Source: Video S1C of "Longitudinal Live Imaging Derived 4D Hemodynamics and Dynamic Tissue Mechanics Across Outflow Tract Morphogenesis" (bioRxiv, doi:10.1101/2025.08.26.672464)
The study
The authors image the beating hearts of living chick embryos, cultured outside the shell, by high-frequency ultrasound on days 4, 5 and 6 (stages HH21, HH24, HH27). From the same embryos they build moving 3D models of the cardiac outflow tract (OFT) and simulate blood flow and wall mechanics.

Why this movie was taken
It is the day 6 (HH27) member of a set showing how the OFT cushions move. No perturbation is described; there is no dye or reporter. It is a single grey-scale B-mode section, brightness being echo strength. Raw recordings were 130 frames per second over at least 15 beats, then averaged into one cardiac cycle; this file looks processed, but that and its playback speed are not stated. The OFT has a proximal part (pO, ventricle side) and a distal part (dO, vessel side), which has two outlets by this stage. Two blue asterisks and one magenta asterisk are not explained; they probably mark the dO and pO cushion sites respectively. Scale bar 1 mm.

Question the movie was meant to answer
How do the cushion regions of the OFT open and close during a heartbeat at this stage, and how are their movements timed relative to one another?

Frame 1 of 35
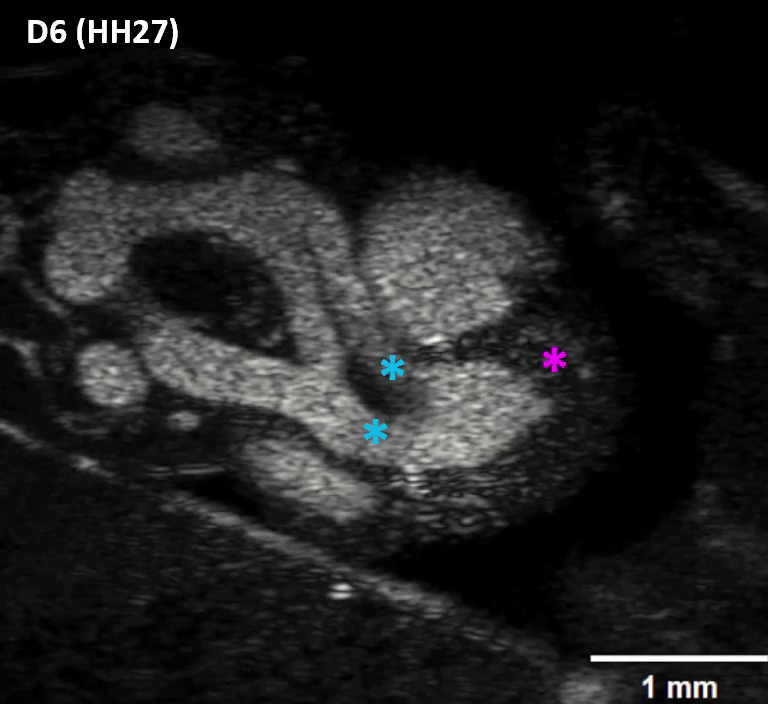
This is the outflow tract of a day-6 chick heart, the muscular tube carrying blood from ventricle to arch arteries. Its myocardial sleeve is lined by cushions, soft hyaluronan-rich matrix populated by mesenchymal cells. They work as valves before leaflets exist: contraction presses them together to limit backflow, and ejected blood pushes them apart. At this stage they are also becoming the septum and valve primordia that separate the aortic and pulmonary paths. The movie asks whether the proximal and distal cushions open and close together or in sequence.

Avian red cells are nucleated and scatter ultrasound strongly, so the bright, speckled areas are most likely blood, and the darker areas cushion or wall. Here the distal tract holds blood: at the lower distal mark a column runs unbroken from a large pool into the vessels. Beside the upper mark a dark wedge, probably cushion or septal tissue, borders a fainter, narrower channel. At the proximal mark no comparable blood column is visible, so the proximal cushions are probably apposed while the distal tract is at least partly open. That would fit late ejection, but one section cannot fix the phase, and a lumen could lie out of plane. The large upper pool's identity is also uncertain.

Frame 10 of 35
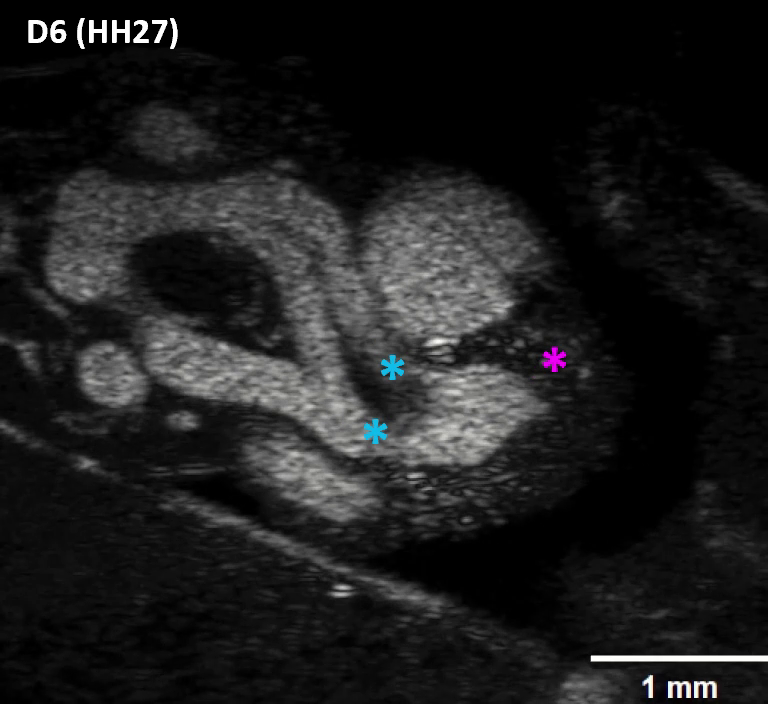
The distal outflow tract is beginning to narrow, as expected when ejection ends and its cushions move together. The dark wedge, probably cushion or septal tissue, now reaches down toward the lower distal mark, while the opposite wall has moved slightly inward. Between them they pinch the blood column to a visibly thinner neck, though it still joins pool to vessel. The adjoining pool is slightly smaller, which fits blood having left it. At the proximal mark there is still no obvious blood column.

Narrowing distally while the proximal region already looks shut supports the late-ejection reading, and a contraction wave travelling from ventricle toward vessels. In younger chick hearts, the outflow myocardium is known to contract in this peristaltic way. Tissue sliding through the section could mimic some of this. The heart looks still until the last step, perhaps because images are repeated or held, so the delay says little about the true closing speed.

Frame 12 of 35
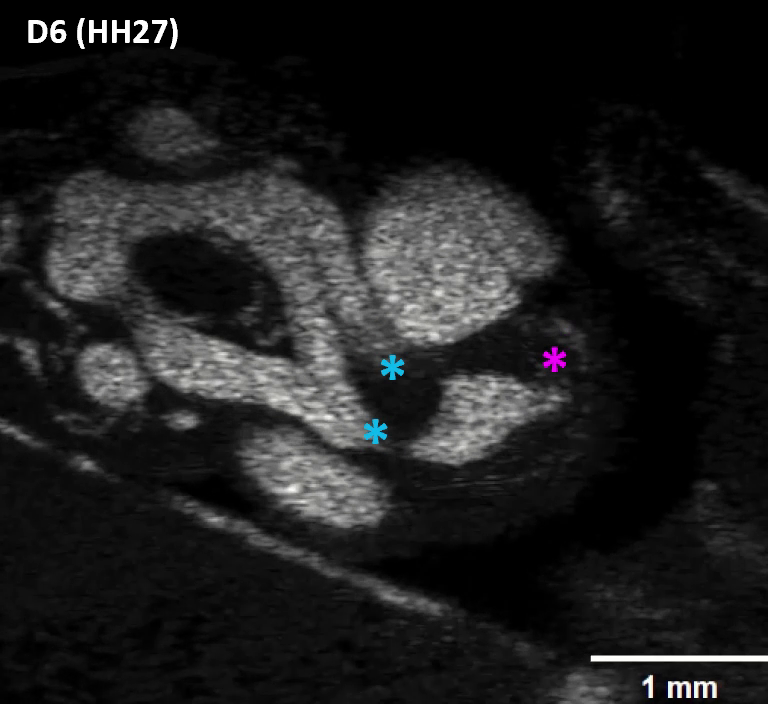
The distal outlet has closed in this section, and the proximal end has then begun to part while the distal seal holds, as expected of two cushion sites working out of step. The blood column at the lower distal mark parts first, and the fainter channel stops above the upper mark in the same step, so both outlets seem to shut together. Dark cushion tissue then broadens into a rounded plug about 0.4 mm across at its widest. The arterial vessels stay filled, which fits a seal protecting them from backflow.

Behind that seal the remaining pool narrows distally, and its tip, which had stopped level with the proximal mark, lengthens by a little under 0.1 mm and thickens beside it. The proximal cushions are therefore probably starting to part before the distal ones do, either because their myocardium relaxes, because the expanding ventricle draws on the lumen, or because the closing distal cushions displace blood that way. No open path into the ventricle is visible yet. The large upper pool widens slightly; if it is a chamber, that could be filling, but its identity remains unclear.

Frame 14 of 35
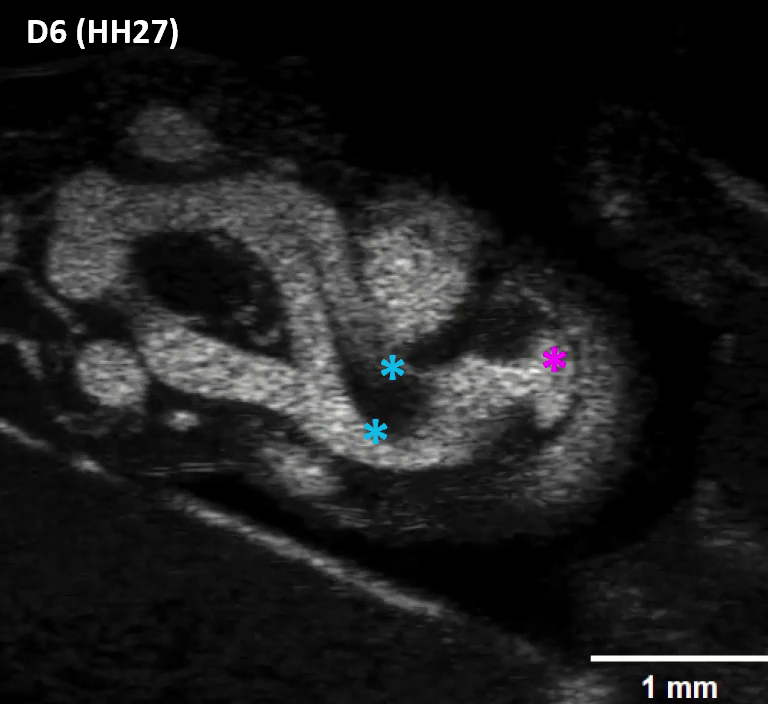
The outflow tract has reopened along its length, proximal parting first, and the heart has probably reached the turn from filling to ejection. The proximal tip had already lengthened while the distal end was shut; it now thickens as the plug at the lower distal mark shrinks and blood rejoins pool to vessels. The proximal lumen then widens further into a column that reaches the mark and branches there. Early distal refilling may be outflow blood moving onward or arterial blood returning as the distal wall relaxes; flow direction is not visible. At the upper mark only a faint, thin strand joins channel to pool, so opening of that outlet is uncertain.

As the proximal path widens, the large upper pool loses about half its area and the one below the distal tract about three-quarters, while speckled blood appears in the tissue around the proximal mark. Most simply, the two pools are atria emptying into a trabeculated ventricle, as atrial contraction is known to do in slightly younger chick hearts (PMC6889516), though motion through the section could contribute. The broad inlet to the ventricle appears last, probably because this is when the ventricle is full enough to show its blood.

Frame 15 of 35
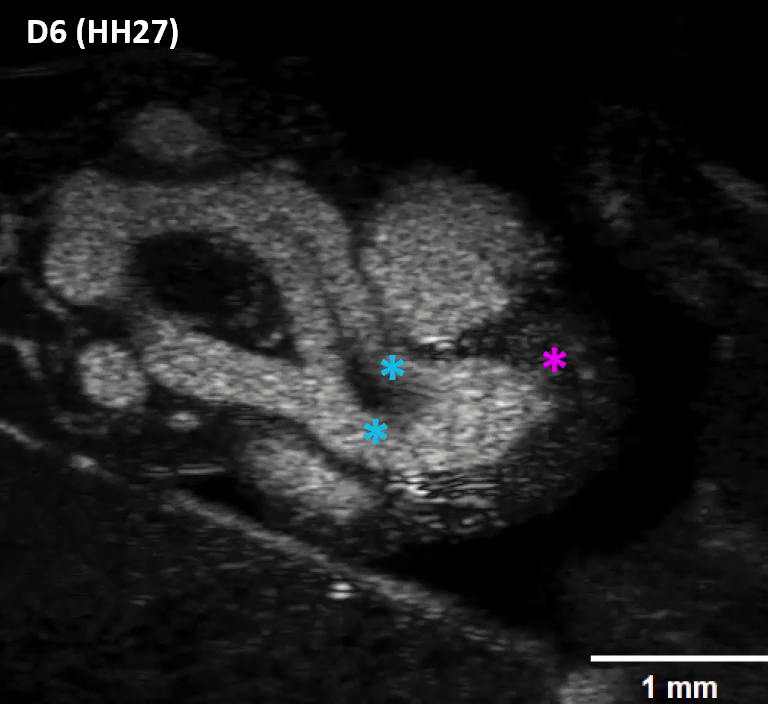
The ventricle and proximal outflow tract have probably squeezed their blood forward, so the heart is now well into ejection. The branching column at the proximal mark is gone and the speckled blood in the surrounding ventricular tissue has faded, as expected when trabecular spaces empty and the proximal cushions are pressed together. Just downstream, the outflow lumen has swollen from a narrow channel into a broad, rounded pool, so its wall appears to stretch and store part of the stroke. Blood still joins pool to vessel at the lower distal mark, and the pool's edge now reaches the upper mark, where the dark wedge is thinner.

The two presumed atria enlarge sharply, the upper one most. Refilling while the ventricle empties is the reciprocal rhythm expected of atria and strengthens that identification. Proximal closed with distal open resembles the opening frame, supporting its late-ejection reading, though tissue also shifts through this section.

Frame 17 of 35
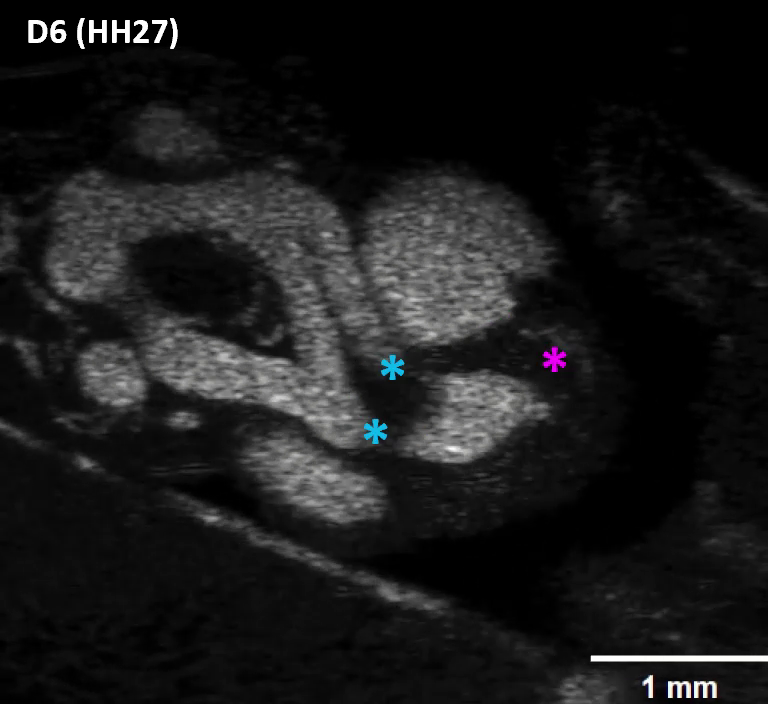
The distal cushions have shut again, so proximal closure is followed by distal closure as ejection ends. The proximal path was already closed when the outflow pool was swollen. Now dark cushion tissue fills the space between the two distal marks, and the blood column has parted just beyond the lower one. The fainter channel stops near the upper mark, so both outlets look sealed in the same step while the arteries stay filled.

Between the closed ends, the outflow tract keeps a smaller, compact pocket of blood, with only a short tip toward the proximal mark. Its area has roughly halved since the swelling, probably because myocardium and elastic recoil squeezed blood onward before the seal formed; some could have slipped back unseen.

Both presumed atria are fuller and rounder, and the ventricular tissue remains dark, which fits end-systole before the next filling. The speckle pattern in the blood resembles that of the first distal closure, so this is probably the same averaged beat shown again rather than a new one. The closed pocket could supply some of the blood seen when the tract reopens.

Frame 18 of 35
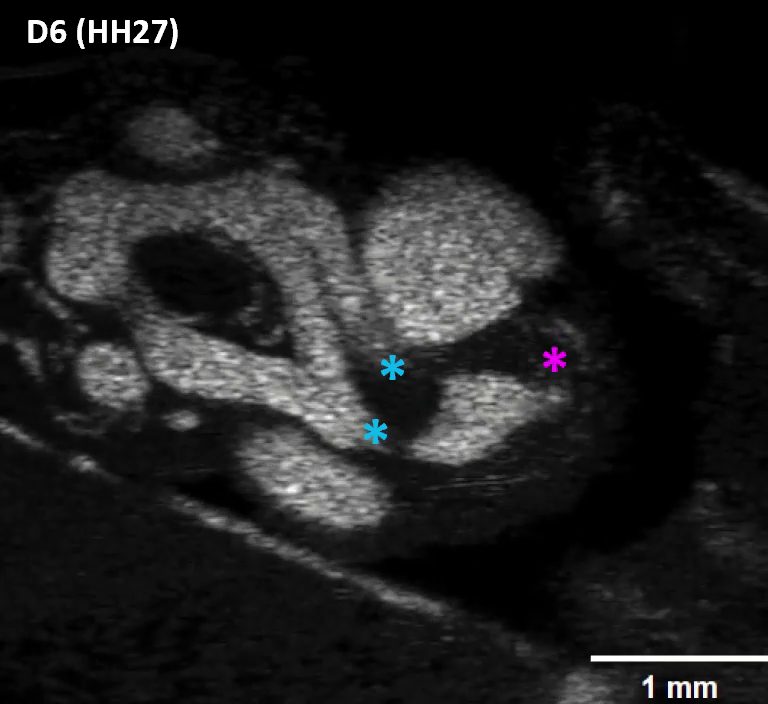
The distal cushions have settled into a firmer seal as the proximal end begins to part, and the heart is probably in early relaxation with the outflow tract shut to the arteries. The dark cushion mass between the distal marks is broader and sharper-edged and bulges into the outflow pocket, whose near edge is pushed back toward the ventricle. Only a faint wisp of arterial blood trails past the lower mark, too thin to show whether any leaks.

The pocket narrows while its tip thickens and lengthens by a little under 0.1 mm, to just beside and below the proximal mark. Proximal parting thus starts while the distal end is still closed, with blood shifting that way because the cushions squeeze it or because the proximal wall and ventricle relax. In slightly younger chick hearts the expanding ventricle is thought to exert suction while the outflow tract is collapsed (PMC6889516). The blood speckle matches the earlier closed state so closely that this is the same averaged beat replayed, not a second beat confirming the step. No open path into the ventricle is visible, but "trapped" may overstate how tightly the proximal end is sealed.

Both presumed atria are slightly larger, consistent with continued filling before they empty.

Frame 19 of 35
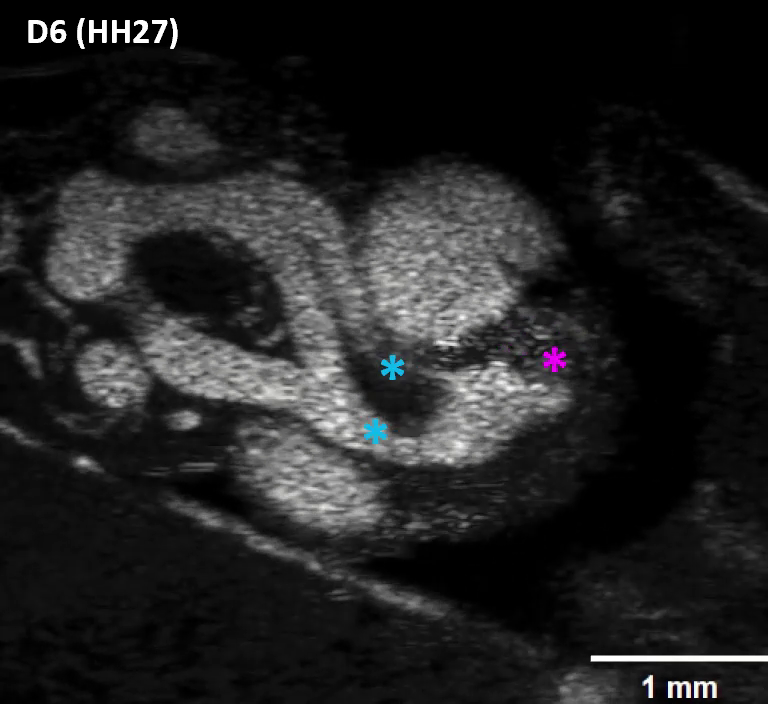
The distal outflow tract is reopening after the proximal end had begun to part, and it does so while the atria are still full, so the distal seal gives way before ejection. Beyond the lower distal mark, blood again runs unbroken from artery to outflow pocket, in a band about 0.2 mm wide along the outer wall. The dark cushion shrinks back from that wall but still fills much of the space between the distal marks. Beside the upper mark the tissue also brightens, but too weakly to show whether that outlet opens in the same step.

The proximal tip, which had already lengthened, now thickens beside its mark, though no broad path into the ventricle is visible. Speckle spreads through the tissue around the proximal mark and below the tract, possibly the first blood entering trabecular spaces. Yet neither presumed atrium has shrunk, so atrial emptying has not visibly begun.

The pocket enlarges as the distal end opens, which favours a relaxing wall admitting blood, perhaps from the arteries, over trapped blood simply leaving; inflow from the proximal side or from out of plane remains possible.

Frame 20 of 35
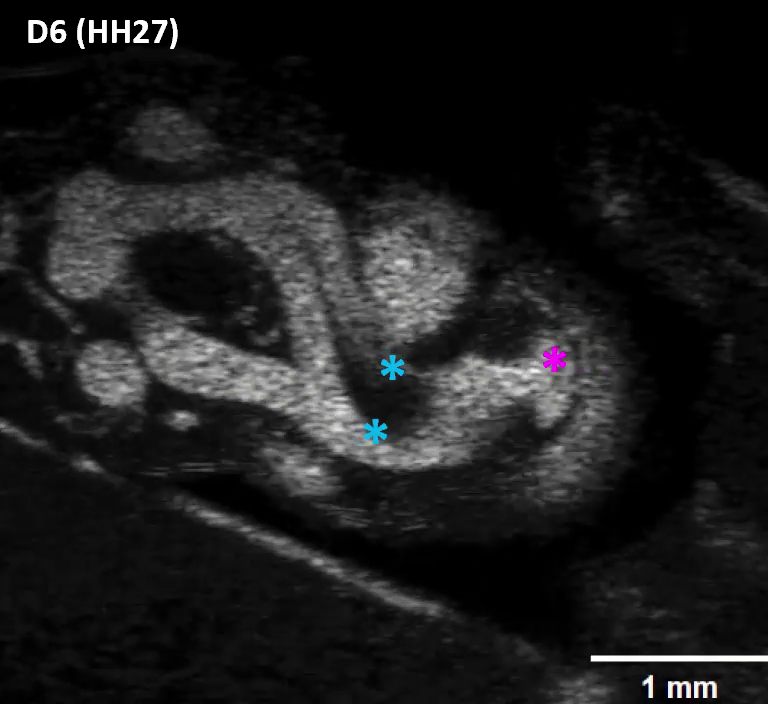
The atria have emptied into the ventricle and the proximal outflow lumen has opened fully, so the heart is probably at the turn from filling to ejection. The upper presumed atrium loses about half its area and the lower about three-quarters, while speckled blood thickens in the ventricular tissue around and beyond the proximal mark, the reciprocal change expected when atrial contraction tops up trabecular spaces.

The tip of the outflow pocket, which had begun to lengthen while the distal end was shut, now becomes a column that reaches the proximal mark and branches there, flanked above and below by dark layers that are probably the separated cushions. Because the lower distal path remains open, blood now runs almost unbroken from ventricle to artery. The distal cushion still fills most of the space between the distal marks, and the upper path is at most a thin, faint strand.

The outflow lumen is slender, not yet swollen as in the earlier ejection phase, so strong ejection has probably not peaked. This image carries the same blood speckle as the earlier filled-ventricle frame, so it is the same averaged moment replayed. Flow direction remains unseen.

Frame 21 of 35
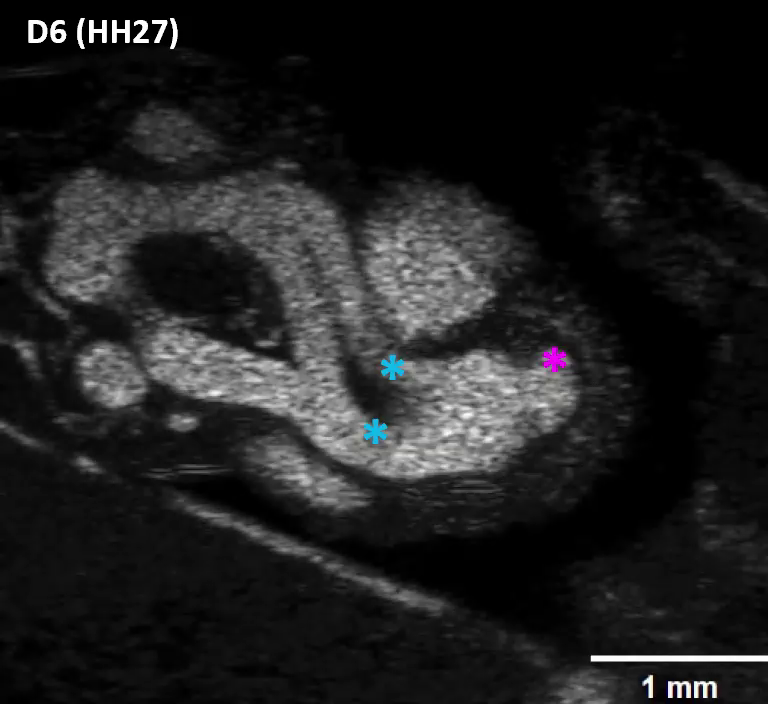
The ventricle has probably delivered most of its stroke into the outflow tract, putting the heart well into ejection with both ends of the tract open. Speckle fades from the ventricular tissue around and beyond the proximal mark as the slender lumen swells into a broad pool. The dark layer beneath the lumen thins greatly, so incoming blood probably flattens the soft cushion and stretches the myocardial sleeve, storing part of the stroke.

The distal cushion shrinks to a narrow wedge. Blood passes the lower mark in a wider band, about 0.3 mm across, and also meets the fainter channel at the upper mark, so both outlets are probably open. The wedge between them may be the forming septum.

Both presumed atria begin to refill, repeating their reciprocal rhythm. The branches into the ventricle are gone, but a wide, rounded end of the pool still fills the region at and just below the proximal mark, so the proximal site itself has not closed. The earlier replay skipped this moment, which is why the swollen tract first appeared with its proximal end already shut.

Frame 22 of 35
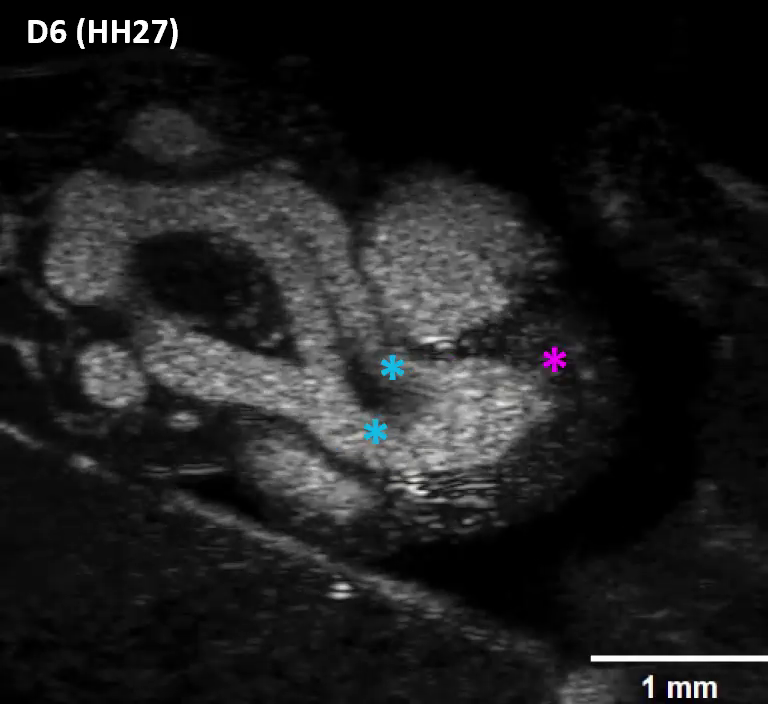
The proximal outflow tract is now closing behind the ejected blood while both distal outlets probably stay open, as expected in late ejection. The pool's rounded proximal end, which lay beneath the proximal mark, tapers and draws back about 0.1 mm toward the arteries, and dark tissue takes its place. Contracting myocardium is probably pressing the proximal cushions together there, which would limit backflow as ventricular pressure falls.

The distal wedge changes little. Blood still passes the lower mark in a broad band and meets the fainter channel at the upper mark. The rest of the pool remains wide, so the stretched distal part has yet to empty much. Proximal closure before distal fits a squeeze travelling from ventricle to vessels, as in younger chick outflow tracts, where the lumen closes proximally to distally (PMC3402486). It also mirrors the opening, in which the proximal tip lengthened before the distal seal gave way.

Both presumed atria keep filling, while the ventricular tissue stays largely dark. Some of the retreat could be the heart shifting through the section, since neighbouring tissue moves too.

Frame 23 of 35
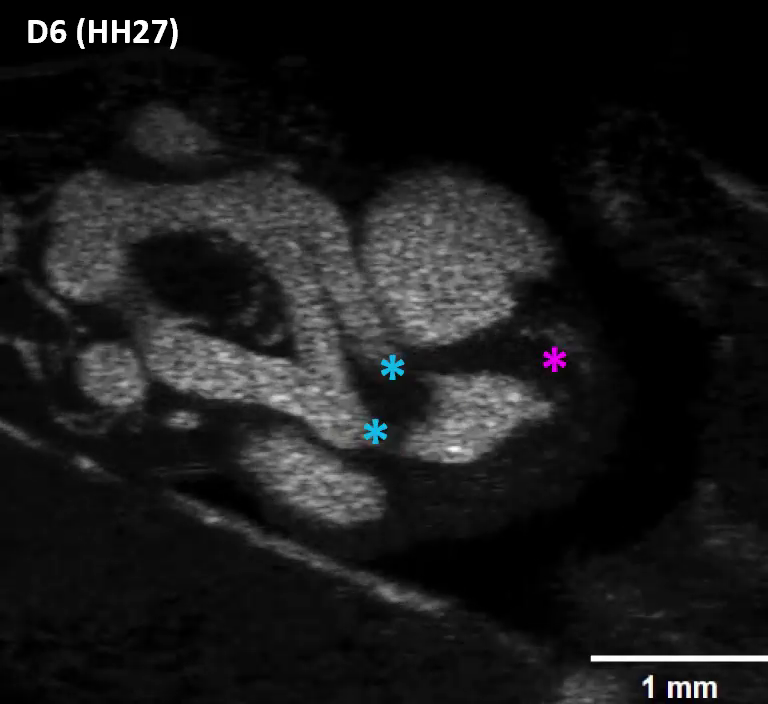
The distal cushions have shut behind the ejected blood, sealing both outlets in this section as ejection ends. Between the distal marks, the wedge expands into a dark plug, and the blood column that passed the lower mark is cut. The fainter channel now stops above the upper mark, while the arteries stay filled.

The broad outflow pool shrinks to roughly half its area as dark layers thicken above and below it. Contracting myocardium and recoil of the stretched wall have probably pushed blood onward and let the flattened cushions thicken again, though some blood could have slipped back unseen.

Both presumed atria are rounder and fuller beside a dark ventricle, fitting end-systole. A slender tip of the pocket still points toward the proximal mark but comes no nearer than before, and the site stays dark, so the proximal end is still shut when the distal end closes. This closure comes six file frames after the last and looks like the same averaged beat replayed, so it shows how the loop is timed, not how regular the heart is.

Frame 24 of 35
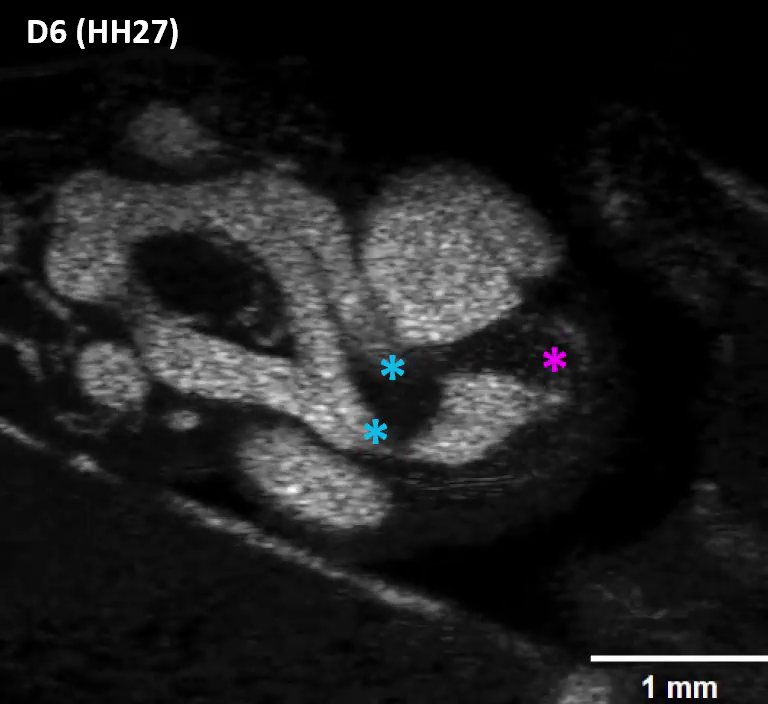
The closed outflow tract has passed into early relaxation, with the distal cushions bulging toward the ventricle, probably because arterial pressure now exceeds pressure inside the tract. The dark cushion mass between the distal marks becomes broader and rounder and indents the outflow pocket, while arterial blood edges slightly past the lower mark. A faint strand along the outer wall almost bridges artery and pocket, so the seal looks weakest there, where the earlier reopening was clearest. Whether any blood leaks through is not resolved.

With the distal end still shut, the pocket narrows and its tip thickens and lengthens to just below the proximal mark, so the proximal end is probably starting to part first. Cushion displacement, proximal wall relaxation, ventricular suction or several of these could shift blood that way. The blood speckle matches the previous pass, so the same averaged moment is being shown again and adds no independent evidence.

Both presumed atria remain full, and only faint speckle appears near the proximal mark, so substantial ventricular filling has probably not begun.

